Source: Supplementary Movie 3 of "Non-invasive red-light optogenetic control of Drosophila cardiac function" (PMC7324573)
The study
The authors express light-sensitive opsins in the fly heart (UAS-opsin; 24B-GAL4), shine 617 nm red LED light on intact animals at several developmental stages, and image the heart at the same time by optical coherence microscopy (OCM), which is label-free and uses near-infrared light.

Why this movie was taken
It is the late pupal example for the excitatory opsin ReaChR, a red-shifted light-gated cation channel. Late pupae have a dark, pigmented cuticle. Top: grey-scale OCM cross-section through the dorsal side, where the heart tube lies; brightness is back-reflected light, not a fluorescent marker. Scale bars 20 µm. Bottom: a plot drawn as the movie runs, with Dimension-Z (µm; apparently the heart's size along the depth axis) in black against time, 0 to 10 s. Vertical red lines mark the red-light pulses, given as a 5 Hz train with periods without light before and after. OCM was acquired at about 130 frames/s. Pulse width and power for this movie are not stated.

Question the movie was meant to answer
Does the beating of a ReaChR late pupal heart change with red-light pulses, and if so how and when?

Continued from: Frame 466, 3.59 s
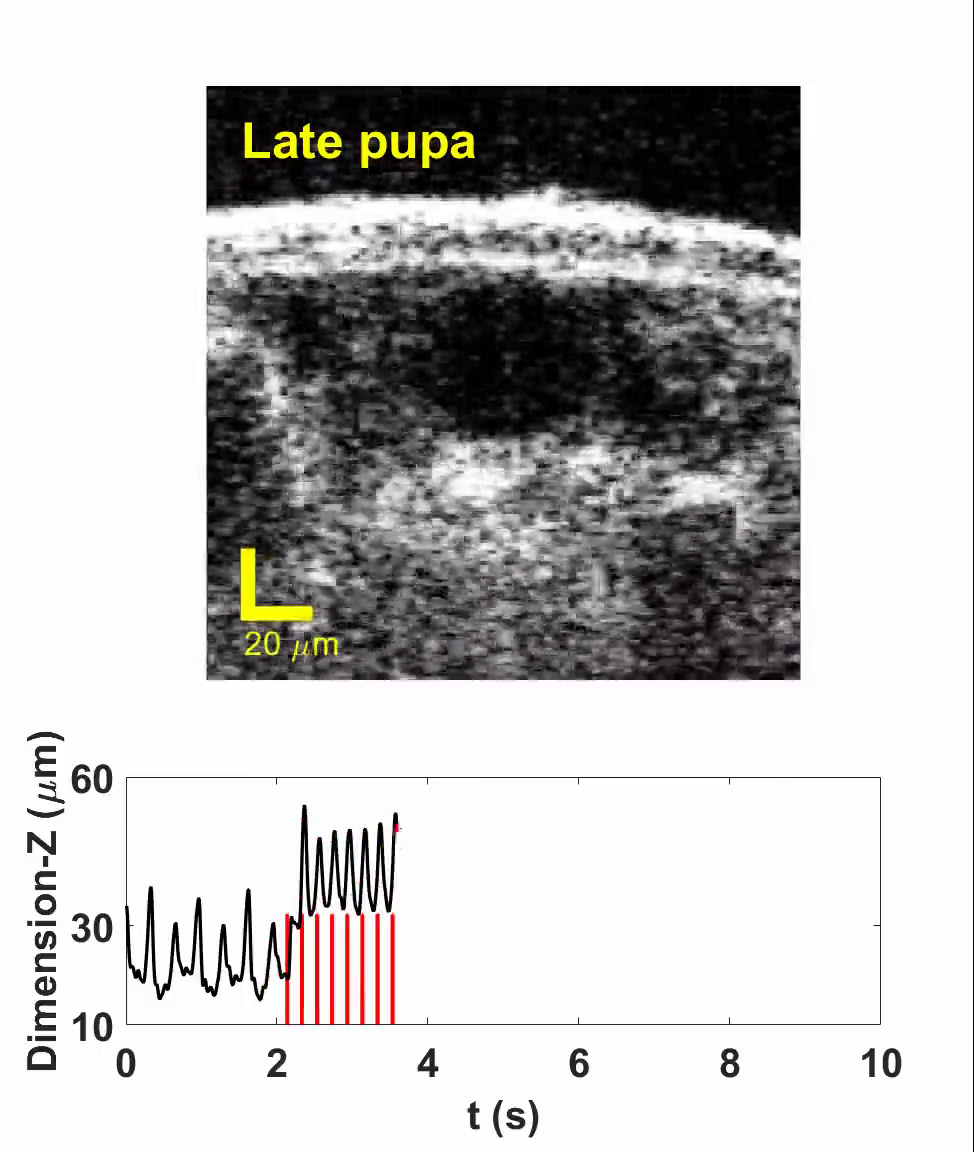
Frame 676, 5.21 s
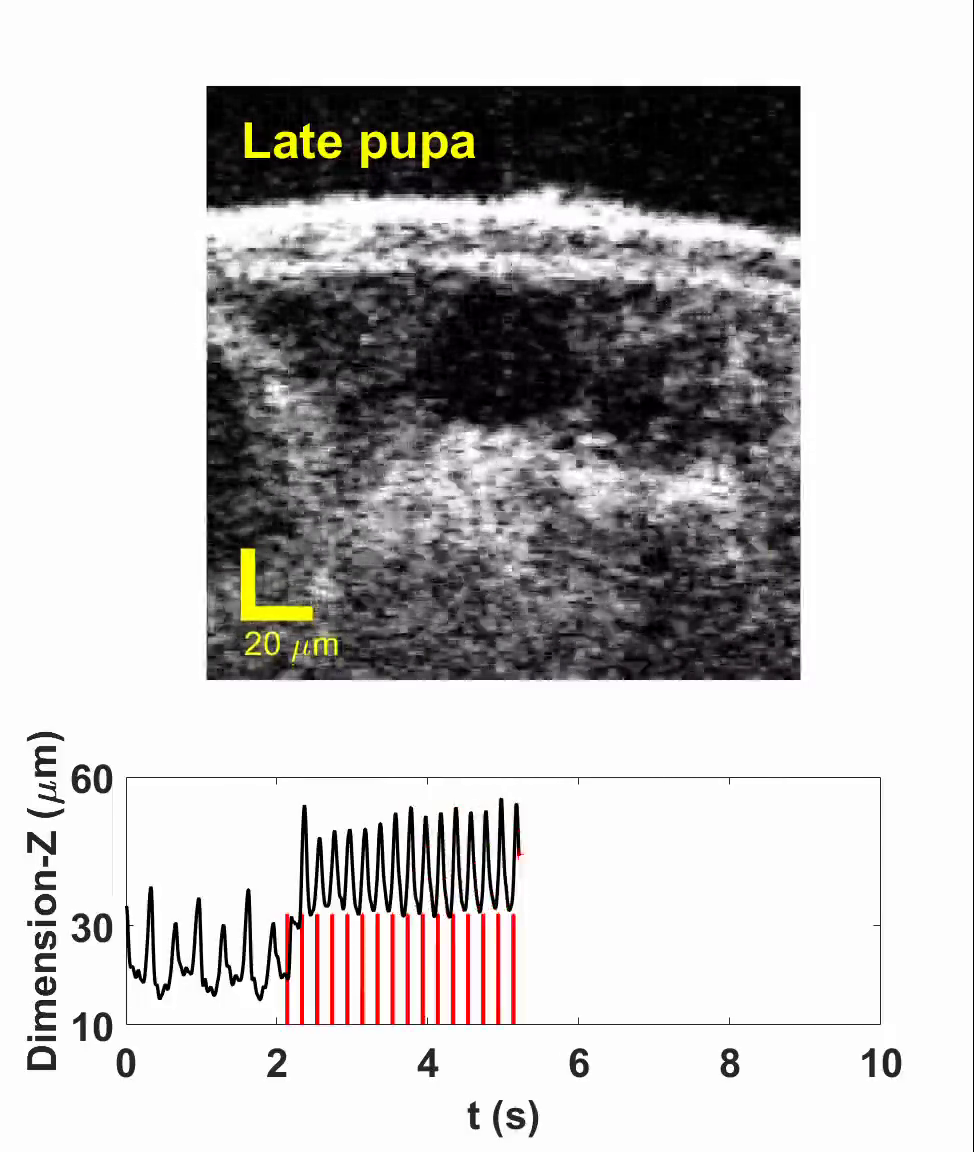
The heart stays captured by the light: each of the eight new pulses is followed by one beat, with no dropped or extra contraction. Within a cycle, the tube shortens for about 90 ms, quickly at first, from about 54 to 33 µm. Its cross-section is smallest some 20 ms before the next pulse and is already growing as the light arrives; filling is fastest over the next 40 ms and peaks 40–50 ms after the pulse. The first pulse of the train needed more than about 20 ms to move the wall, so a reopening that starts this early is probably recovery, while the pulse triggers the next contraction after a delay for ReaChR current, calcium release and force development.

Filling has crept up from about 48–50 µm early in the train to 53–55 µm, while end-systole remains near 32–34 µm. Excursion has therefore grown to about 21 µm, with no sign of fatigue. The cardiomyocytes evidently relax between pulses, so ReaChR is not locking them in contraction. Better relaxation or greater venous return could explain the fuller beats. The raised baseline persists, with its cause still unresolved.

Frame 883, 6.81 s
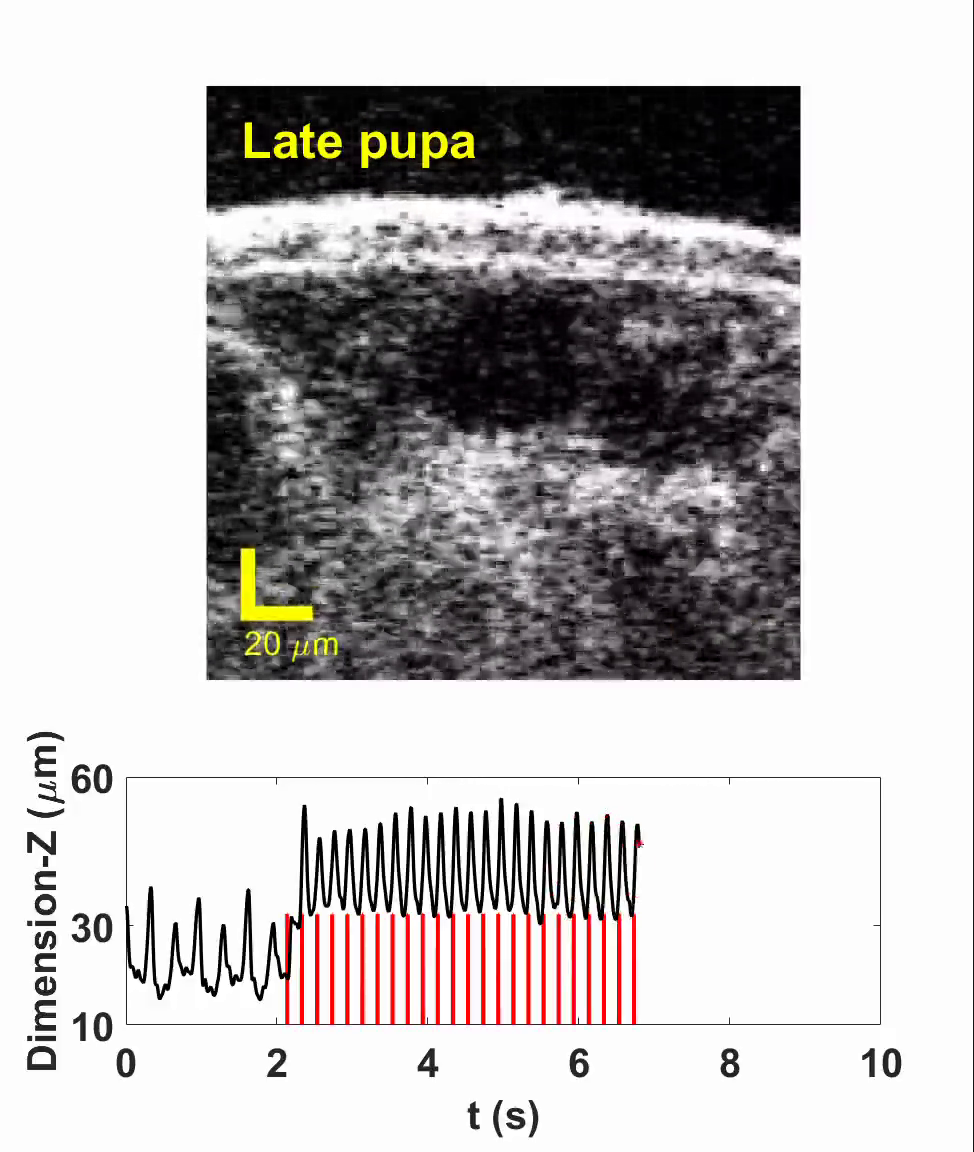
The heart remains entrained: all eight new pulses are followed by one beat each, so after 24 pulses ReaChR drive still sets the 5 Hz rhythm. Filling has eased from about 55 to 50–52 µm while end-systole stays near 31–32 µm, so the growth noted earlier was not sustained. Shorter filling, lower venous return or slight drift could explain this small loss; capture itself has not weakened.

The latest cycle strengthens the recovery reading. The tube shortens over roughly 110 ms, narrowing from the sides as its floor lifts, then widens from about 33 µm and is already refilling as the light comes on. Filling peaks about 40 ms later, before the wall moves inward again.

In other cells ReaChR closes slowly, over roughly 100 ms or more, so some current probably outlasts each pulse. These cardiomyocytes nevertheless relax every cycle, suggesting that calcium removal keeps pace and enough channels recover to trigger the next beat.

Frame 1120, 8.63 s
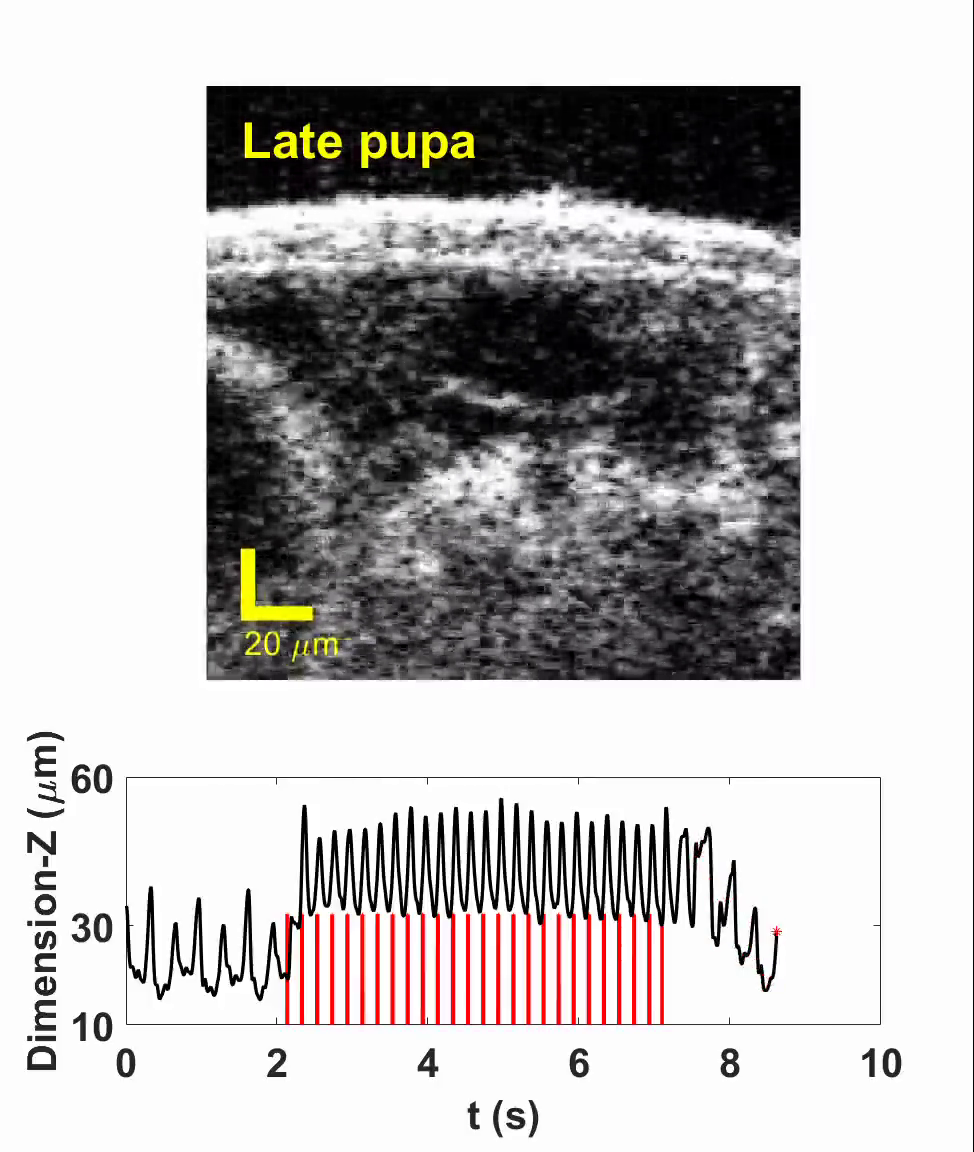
With the light off, the heart has returned to its own pacemaker. The last pulse falls near 7.1 s and its beat is complete by about 7.26 s. The tube then reopens with no pulse to prompt it, confirming that refilling is recovery. It keeps filling for about 0.14 s, twice as long as during the train, so each pulse had probably been cutting filling short by starting the next contraction. Beats continue without an obvious arrest, with filling peaks soon about 0.3 s apart, close to the original 3 Hz. The 5 Hz rhythm therefore depended on the pulses, and pacing did not suppress the intrinsic pacemaker for long.

Beat shape and size recover more slowly. Near 7.6–7.7 s the tube stays distended at 45–50 µm, then refills in two uneven steps near 7.9–8.0 s; successive filling peaks fall to about 43 and 34 µm, while end-systole deepens from 30 to 17 µm. The ventral wall lifts off the granular tissue from about 7.8 s, the gap beneath it reopens, and the wall is now descending as the lumen refills to about 29 µm.

This reversal makes steady drift an unlikely cause of the raised baseline. Lingering ReaChR current or slow calcium clearance could delay recovery, with cardiomyocytes regaining full shortening or surrounding 24B muscle releasing its pull; a light-induced, reversible sliding of deep tissue through the imaging plane remains possible.

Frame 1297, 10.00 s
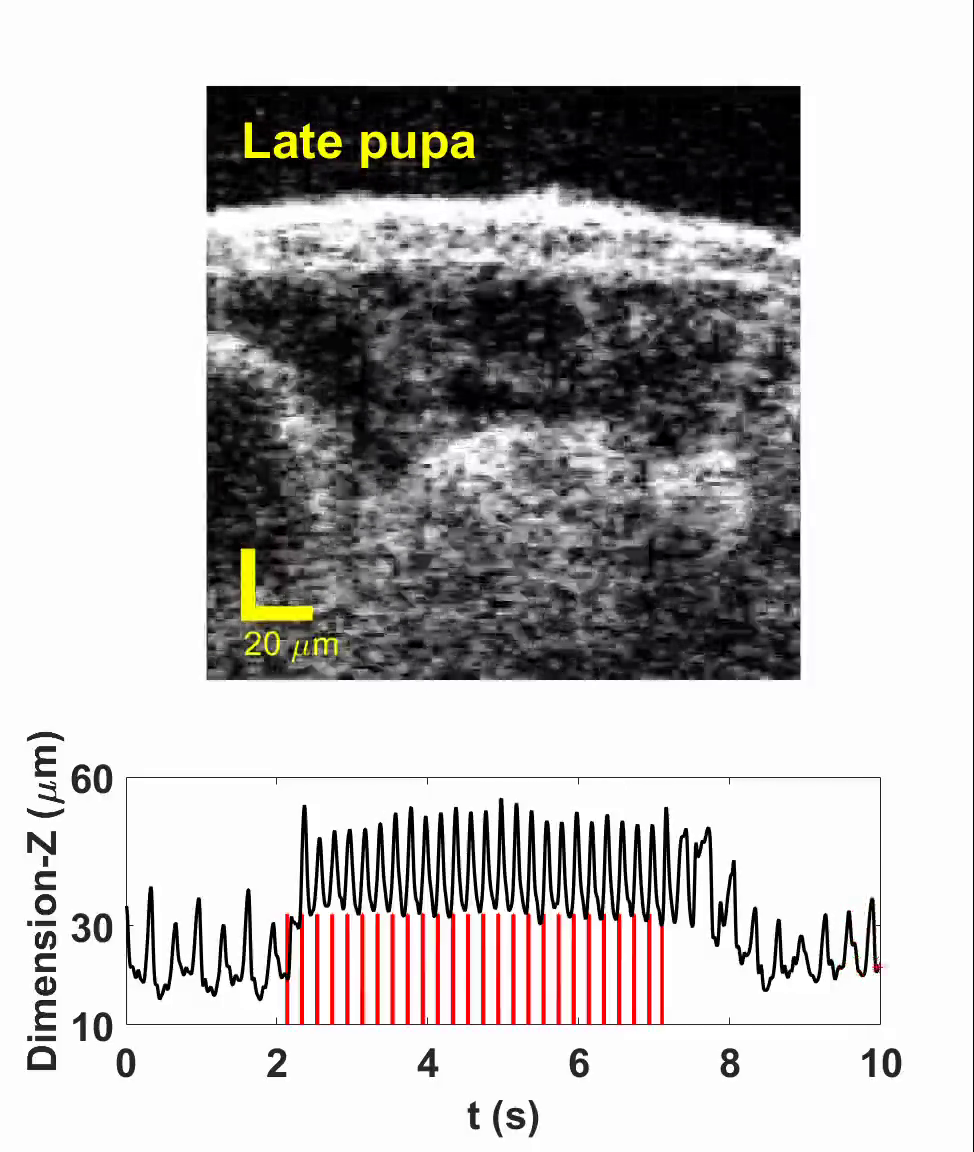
The heart has recovered its own rhythm and, largely, its own beat shape. In the light-off period, filling peaks stay about 0.3 s apart, slightly above 3 Hz, with systole near 19–21 µm. Strength returns more gradually: peaks dip to about 28 µm near 9.0 s, then climb to about 36 µm, with no clear alternation yet. Falling residual ReaChR current and restored calcium cycling or filling could explain this.

The last beat resembles those before light. The ventral wall descends as the lumen refills from about 20 to 35 µm in roughly 100 ms; then the sides close in and depth drops to about 21 µm within some 60 ms, where it holds. The lumen is small after this stroke but broad and shallow late in systole, supporting the earlier idea that the tube eases sideways before it deepens.

Overall, red-light pulses reversibly captured this heart at 5 Hz from the second pulse, while the cause of the raised baseline remains unresolved.

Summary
The fly heart is a myogenic muscle tube: pacemaker activity depolarizes cardiomyocytes, calcium drives shortening, and the tube reopens as calcium is cleared and elastic tissue recoils. Before light (0 to about 2.1 s), this heart beat spontaneously near 3 Hz, with peaks 0.33 s apart (the authors' legend gives 2.5 Hz). It shortened in about 50 ms, reopened first sideways while its depth stayed low, then refilled briefly to 30–38 µm, with fuller and smaller beats alternating.

The red-light train ran from about 2.1 to 7.1 s, 26 pulses at 5 Hz. The first pulse threw the ventral wall down about 13 µm within 45 ms while the sides drew in. From the second pulse, one movement cycle followed each pulse. Depth swung between about 31–34 and 48–55 µm, and the shallow plateau was lost. The ventral wall lay against the granular tissue, whose surface moved with each cycle.

After the last pulse, the tube reopened unprompted but stayed distended until about 7.7 s, when the wall began to lift free again. By about 8.5 s systole was deep again, and beats came about every 0.3 s; filling rose to about 36 µm by 9.9 s.

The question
Yes: red light reversibly changed the rhythm from about 3 to 5 Hz, one cycle per pulse for about 5 s with no dropped cycles, then back to slightly above 3 Hz. Locking was clear from the second pulse.

The timing fits light-triggered contraction. Depth peaks 40–50 ms after each pulse and then falls. In the larval and early pupal ReaChR movies of the same paper, depth likewise starts to fall about 60 ms after a pulse. When the pulses stop, reopening still occurs but lasts twice as long. Direct ReaChR pacing of cardiomyocytes is therefore the likeliest cause. 24B-GAL4 also drives other muscle, though, whose twitches could add to the 5 Hz movement. No opsin-free control is shown here. The late pupal NpHR movie shows that red light alone does not force beating: with that inhibitory opsin it stops the heart. In larval hearts expressing another channelrhodopsin under 24B-GAL4, the parental lines without opsin barely changed rate under blue light (PMC4758921).

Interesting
First, the tube deepens within 50 ms of the first pulse and stays deep until about 0.6 s after the last. Depth also rises during pacing in the larval and early pupal ReaChR movies, but not in the adult, so chance drift is unlikely. The cuticle stays still while deeper tissue shifts. Muscle under the heart may pull its floor down, or deep tissue may slide through the imaging plane. The change is clear, its cause uncertain. A heart-restricted driver such as tinC-GAL4 and imaging of adjacent planes would separate these.

Second, large and small beats alternated before light, in wall height as well as in the trace, and this was not clear afterwards. It resembles mechanical alternans, perhaps from incomplete calcium recovery. I have low to moderate confidence because only about six beats are seen. Longer dark recordings with a calcium reporter would test it.

Third, the near-3 Hz rate returned before beat shape and strength, with the weakest filling near 9.0 s. Pacemaking and contractility may recover separately, perhaps because of slow ReaChR closure (about 0.15 s in retinal neurons, PMC5090658) or altered calcium stores; closure alone looks too fast for a recovery of 1–2 s. I have moderate confidence in the timing and low confidence in the cause. Varying train length, and comparing a faster-closing opsin, would test it.

